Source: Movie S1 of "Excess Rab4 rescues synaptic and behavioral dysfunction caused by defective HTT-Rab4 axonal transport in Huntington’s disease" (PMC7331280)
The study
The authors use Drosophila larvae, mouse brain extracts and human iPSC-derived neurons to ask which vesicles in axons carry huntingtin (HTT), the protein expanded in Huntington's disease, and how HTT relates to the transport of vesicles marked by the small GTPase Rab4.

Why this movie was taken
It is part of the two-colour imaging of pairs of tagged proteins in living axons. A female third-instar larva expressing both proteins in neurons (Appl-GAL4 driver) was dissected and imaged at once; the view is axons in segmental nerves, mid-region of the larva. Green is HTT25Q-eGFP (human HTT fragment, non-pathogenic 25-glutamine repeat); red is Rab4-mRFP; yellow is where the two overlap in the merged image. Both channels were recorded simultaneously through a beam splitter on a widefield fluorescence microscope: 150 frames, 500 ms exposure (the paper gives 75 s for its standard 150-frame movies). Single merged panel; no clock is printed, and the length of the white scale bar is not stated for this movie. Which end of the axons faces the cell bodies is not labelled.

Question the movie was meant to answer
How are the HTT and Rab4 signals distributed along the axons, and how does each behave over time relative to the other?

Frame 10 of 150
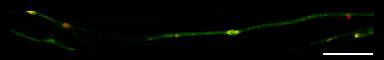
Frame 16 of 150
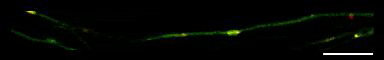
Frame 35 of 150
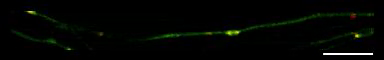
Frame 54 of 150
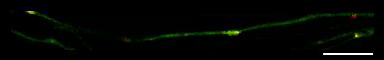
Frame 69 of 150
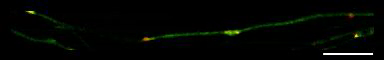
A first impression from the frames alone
Two successive carriers slow or stop at some of the same places, suggesting fixed pause sites on the track. Seen: the second carrier creeps about one bar before the accumulation (frames 8-22), stalls about half a bar before it (frames 35-43) and lingers about 0.3 bar before it (around frames 47-64). Much later the lead carrier slows about one bar out (frames 93-104), briefly stops near half a bar (about frame 128), and ends paused near 0.3 bar (frames 132-150). The match is partial: the lead carrier also near-pauses about 0.75 bar out, where the second ran through. Inference: microtubule ends, bound MAPs or parked organelles could set stops by place. The notes treat pausing as controlled by each carrier and do not test shared positions.

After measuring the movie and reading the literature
Vesicles' shared stopping places match chance
Two vesicles moving along the same fly nerve fibre both slow down at two of the four places checked, but each slows so often that this much overlap is expected by chance.

What cannot be tested comes first. Nothing in this movie marks microtubule ends, MAPs or organelles, so no cause of pausing can be identified, and only two carriers, plus a short third track, cross the stretch. The overlap tests that could be run came out against the claim of shared places beyond chance.

The first reader noticed that two carriers on one axon seemed to slow at the same places at different times. I made full-frame kymographs and tracked both. The axon does not move and no frames repeat, so the pauses are real.

Of the three places the reader matched, two agree. About one scale bar before the accumulation both carriers slow mildly at 180-188 px, and about 0.3 bar before it both halt near 217 px. At half a bar they are in opposite phase: the earlier carrier's longest stall is crossed by the later one in three frames, and the later one's halt is jumped by the earlier one in two. The later carrier's stop at 0.75 bar is ignored by the earlier one. Part of the 'lingering' is a reversal of about 8 px.

Each carrier slows about every 10 px, so coincidences are expected. Profile correlation is positive but weak (r 0.26-0.41; p 0.10-0.39). Slow sites lie 3.35 px from the other carrier's nearest site, against 3.7 px by chance.

How much does this null mean? In simulations, sites that stop carriers on three quarters of passes are detected about 80% of the time, but sites that stop a quarter of passes only 16-24% of the time. The movie therefore argues against near-obligatory stops and says little about occasional ones. Occasional stops are the published case: in worm axons vesicles may traverse or pause at the same sites, taken as microtubule ends.

A third carrier, moving the other way in frames 51-66, also slows at 182-184 px. This is the best evidence for a fixed slow zone, but the three-carrier coincidence has p=0.10 to 0.21. In the other movies, 0 of 29 track pairs matched, a weak test without its own positive control.

The source paper plots both tracks in Fig. 2a and measures pause frequency and duration; I found no test of pause position in the figures and passages examined.

Conclusion: pauses confirmed; two of three claimed shared places agree; fixed pause sites not supported beyond chance, with part-time sites left open. If real, this would be a fly example of a known phenomenon.

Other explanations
1. Fixed sites used only on some passes, such as microtubule ends or obstacles (about 30%). For: L, B and the oppositely moving C slow at 182-185; L and B both halt near 217. In worm axons vesicles pause at, or pass straight through, the same position; retrograde vesicles pause there on about 24% of passes, a rate at which this movie has little power. Against: three-carrier p=0.10 and 0.21, pair p=0.30; no marker imaged. Sites that nearly always stop carriers are excluded.
2. General slowing near the accumulation without discrete sites (not exclusive of either explanation above; not tested separately). For: both carriers dwell longer in 209-220 than in 172-180, and B turns at 224 near the accumulation's edge. Against: L also halts far away at 98-103 and 145.
3. Drift, repeated frames or tracking bias (<5%). Against: accumulation fixed within 1.5 px, no duplicates, channels agree.

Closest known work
Nearest, opened: PMC7873188 (Sci Rep 2021). C. elegans synaptic vesicle precursors both traverse and pause at the same kymograph position; positions with at least 10 traverses and 5 pauses are treated as microtubule ends. Same idea of place-fixed, part-time pauses; differs in organism, cargo and number of vesicles (2-3 here). Left as new: only a possible fly HTT/Rab4 example, not established.
PMC6823667 (opened; review): microtubule ends, stationary cargo and actin-rich regions as stall sites.
PMC4695265 (Che 2016) and PMC13083050 (Sood 2018): not openable; known only by title and through the review.
PMC7331280: source paper, opened.

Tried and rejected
Drift, duplicated frames and channel bias as causes of the pauses. Dwell-profile correlation at three smoothing widths, lag scan, reversed profile, block shuffles. Nearest-site test; a C slow point within 3 px of both an L and a B site happens 24% of the time by chance. Three-carrier shift tests. Power at four stopping rates, which weakened my first reading. Automatic tracking in five other movies, weak. Not possible here: microtubule-end, MAP or mitochondria markers; more carriers in this axon. Speeds were not converted to micrometres because the scale bar has no stated length.

